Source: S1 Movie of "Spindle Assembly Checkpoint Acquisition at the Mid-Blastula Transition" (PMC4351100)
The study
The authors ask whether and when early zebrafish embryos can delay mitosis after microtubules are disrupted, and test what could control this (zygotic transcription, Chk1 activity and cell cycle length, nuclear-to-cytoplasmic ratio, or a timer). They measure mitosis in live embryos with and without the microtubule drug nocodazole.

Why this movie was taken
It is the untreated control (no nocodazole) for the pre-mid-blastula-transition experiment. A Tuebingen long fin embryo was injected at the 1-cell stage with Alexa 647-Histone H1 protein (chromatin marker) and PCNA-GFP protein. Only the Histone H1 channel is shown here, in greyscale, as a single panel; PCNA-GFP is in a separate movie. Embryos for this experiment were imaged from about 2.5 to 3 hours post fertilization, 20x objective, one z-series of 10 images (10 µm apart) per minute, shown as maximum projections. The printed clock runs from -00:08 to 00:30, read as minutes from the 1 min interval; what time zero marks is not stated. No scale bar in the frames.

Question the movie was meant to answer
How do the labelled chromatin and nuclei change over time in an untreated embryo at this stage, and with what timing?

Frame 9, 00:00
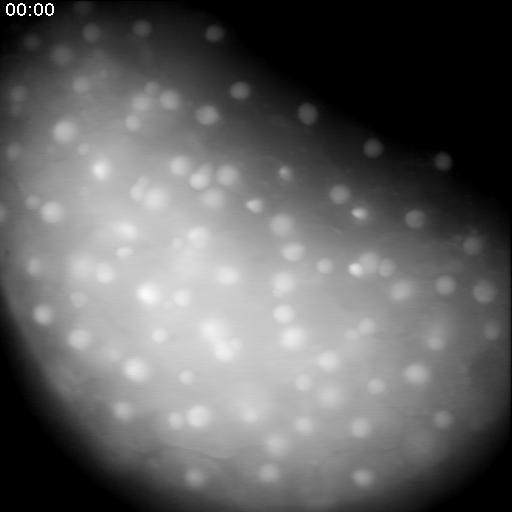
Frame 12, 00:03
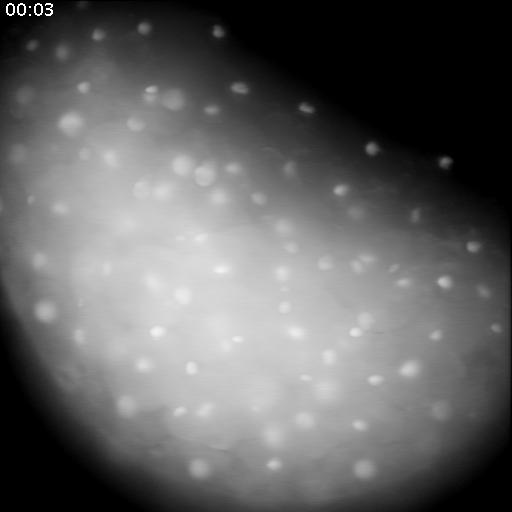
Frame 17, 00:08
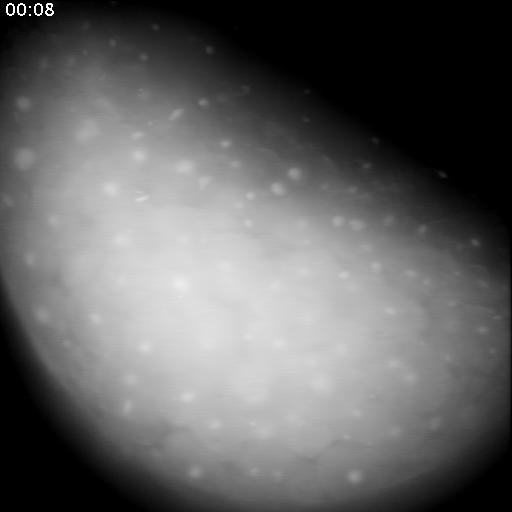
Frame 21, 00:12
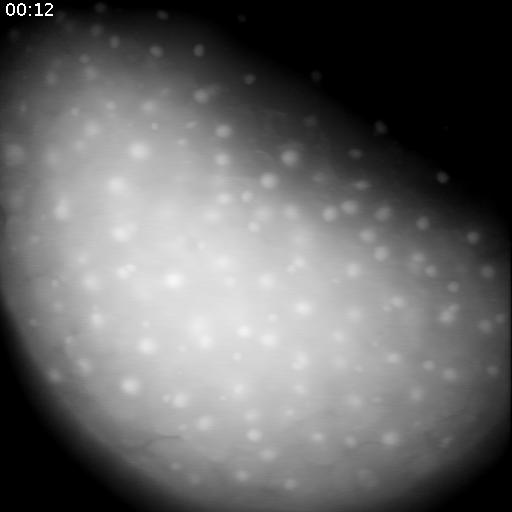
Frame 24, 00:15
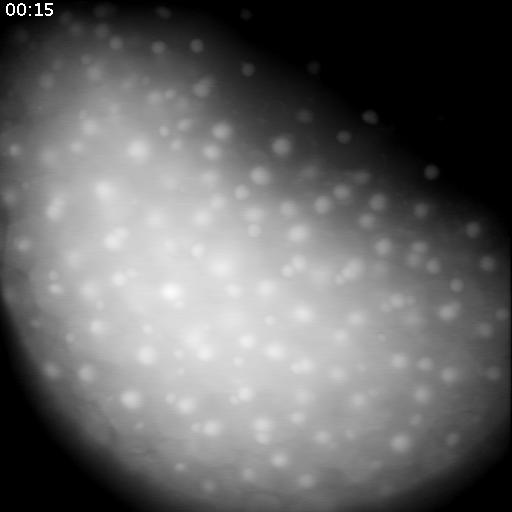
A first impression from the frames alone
Nuclei of clearly different size enter the next mitosis almost on schedule together. Seen: the two parent nuclei were similar in size. The first cell's daughters are already round and large at 00:08. The neighbour's daughters are still small, compact masses then, and remain visibly smaller at 00:16. Yet one small nucleus condenses at 00:18 with the large pair, and its apparent sister only at about 00:20. Late lower-margin nuclei in the first round also grow very large before collapsing. Inference: entry is not triggered at a fixed nuclear size, so nuclear growth and the Cdk1 clock are separable in these cells. The small nuclei may belong to smaller cells or may import less protein. This matters because nuclear-to-cytoplasmic ratio is one of the candidate controls in the study.

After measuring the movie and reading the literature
Apparent small nuclei are mostly a projection effect
Two sister nuclei that look much smaller than their neighbours before dividing again are nearly the same size in the second colour of the same embryo, probably because bright haze in the flattened image stack hides their edges.

The decisive test, nuclear volume in the raw z-planes, cannot be run: only flattened movies are published. What follows rests on one embryo seen in two colours.

The reader picked two neighbouring cells in a control zebrafish blastula. One pair of daughters (A1, A2) looked large and the other (B1, B2) small, yet three condensed together at 00:18 and the fourth at 00:20. All four lineages and times are correct, and the PCNA-GFP channel agrees to within a minute.

The size difference mostly disappears there. At frame 22, B1 and B2 are 12-13 pixels across in histone H1 but 16-17 in PCNA; A1 and A2 are 18-19 in both. Before entry the PCNA diameters are 21.6 and 20.6 (A) and about 19 (B). The channels disagree for both B daughters and for neither A daughter nor parent. About 10% remains. Part may be focus, since A is blurrier and blur inflates size here; part may be real, since the B nuclei also take up PCNA slightly later.

The likely cause is the maximum projection of ten planes 10 um apart, in which only the part of a nucleus brighter than haze in other planes survives. This predicts that H1 size falls short of PCNA size where H1 haze is bright. It does: strongly in the 50 sharp nuclei (rho -0.71), weakly in all 175 (rho -0.28). The B daughters sit in haze of 152-195 grey levels, A1 and A2 in 70-134. Simulated clipping roughly reproduces B2. Against this, 30 of 44 nuclei in the brightest haze are not noticeably shrunk, 19 of 129 good-contrast nuclei are, and one of the two real nuclei used for clipping failed at high levels. The correlation is seen; the mechanism is untested.

The wider claim, that entry is not triggered at a fixed nuclear size, is not supported by this pair. Size before entry is unrelated to entry time in both rounds (n=80 and 98), but a size trigger predicts that too. In round 1, nuclei larger early enter earlier; in round 2 they do not. Late lower-margin nuclei are no larger (21.3 against 20.8 pixels). Of 13 sharp neighbour pairs entering within a minute, one differed by more than 1.2-fold.

None of the paper's four figures plots nuclear size. The nearest paper opened, PMC13680386, follows zebrafish nuclear radius in 3D. What is left is a caution: do not judge nuclear size from this H1 projection alone.

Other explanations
1. Growth separable from mitotic entry (first reader). Needs different true volumes at entry and no size threshold. For: diameter before NEB is unrelated to NEB time (round 1 rho 0.03, n=80; round 2 rho 0.02, n=98), and round-2 size at the early time point (sixth tracked frame) does not predict interphase length (rho 0.01, n=90). Against: the example loses most of its contrast; the null is also what a threshold predicts; B1, slower, enters 2 min later having reached 19 px. About 0.1 that this pair shows it; 3D volumes and cell volumes cannot be obtained here.

2. Fixed size threshold. For: round-1 nuclei that are larger early enter earlier (rho -0.37, p=0.001, n=74) and sharp nuclei have a robust CV of 6% at entry (n=20). Against: this may be a head start; it is absent in round 2 (rho -0.07, p=0.50, n=90); CV at entry (0.11 and 0.15) is not clearly below the early CV (0.12 and 0.13). Not shown; about 0.15.

3. Real compaction: histone H1 fills less of the B nuclei than PCNA. For: not excluded for the 22 good-contrast or low-haze exceptions (overlapping counts) in a check. Against: the ratio follows local haze in sharp nuclei and parents and A daughters agree. About 0.15.

4. Smaller cells or less import in lineage B. For: later, weaker early PCNA signal. No membrane label or import test. Could explain only the residual.

5. Depth or focus inflating A. Supported by blur; affects the residual.

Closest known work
Nearest: PMC13680386 (opened by keyword passages). Same: zebrafish, labelled histone H1, nuclear radius followed in 3D through cycle 10, desynchronization, near-constant mean nuclear volume. Different: the passages read do not test size at entry against timing between neighbours. Left as new here: nothing biological; only a measurement caution for H1 maximum projections.
PMC3131289 (opened): medaka, nuclear area measured on maximum projections, metasynchronous division, unequal cell volumes; no entry-size test in the passages read.
PMC5554259 (opened): Xenopus, altered nuclear size shifts cycle lengthening at the MBT; a manipulation, not cell-to-cell entry.
PMC4913252 (opened): mouse, nuclear size follows cell size within a stage.
PMC10978805 (opened): review of N/C ratio and cleavage timing.
PMC6283880 (opened): zebrafish nuclear volume falls over the 64-cell to oblong stages.
PMC7755385 (opened; only one passage returned, not on size): nuclei as pacemaker in Xenopus extract. PMC7314552 and PMC5922972 (abstracts only).

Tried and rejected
Half-maximum radial diameters showed a smaller PCNA gap (f26: 18.0/18.5 against 16.0/16.0; B1 17.0 at f28) but were unstable in H1, so a blurred-sphere fit replaced them. Synthetic 12, 16 and 20 px nuclei added into H1 near A and B were recovered within about 2 px, so an additive background slope alone does not explain the shrinkage; clipping was tested instead. Population size-timing tests are limited by blur and small sharp subsets (n=20 and 33). A few very small sharp 'entries' (9-11 px) were not checked by eye and are not used. Tracks were automatic and not hand-verified. No gross intensity jump or duplicated frame was seen.

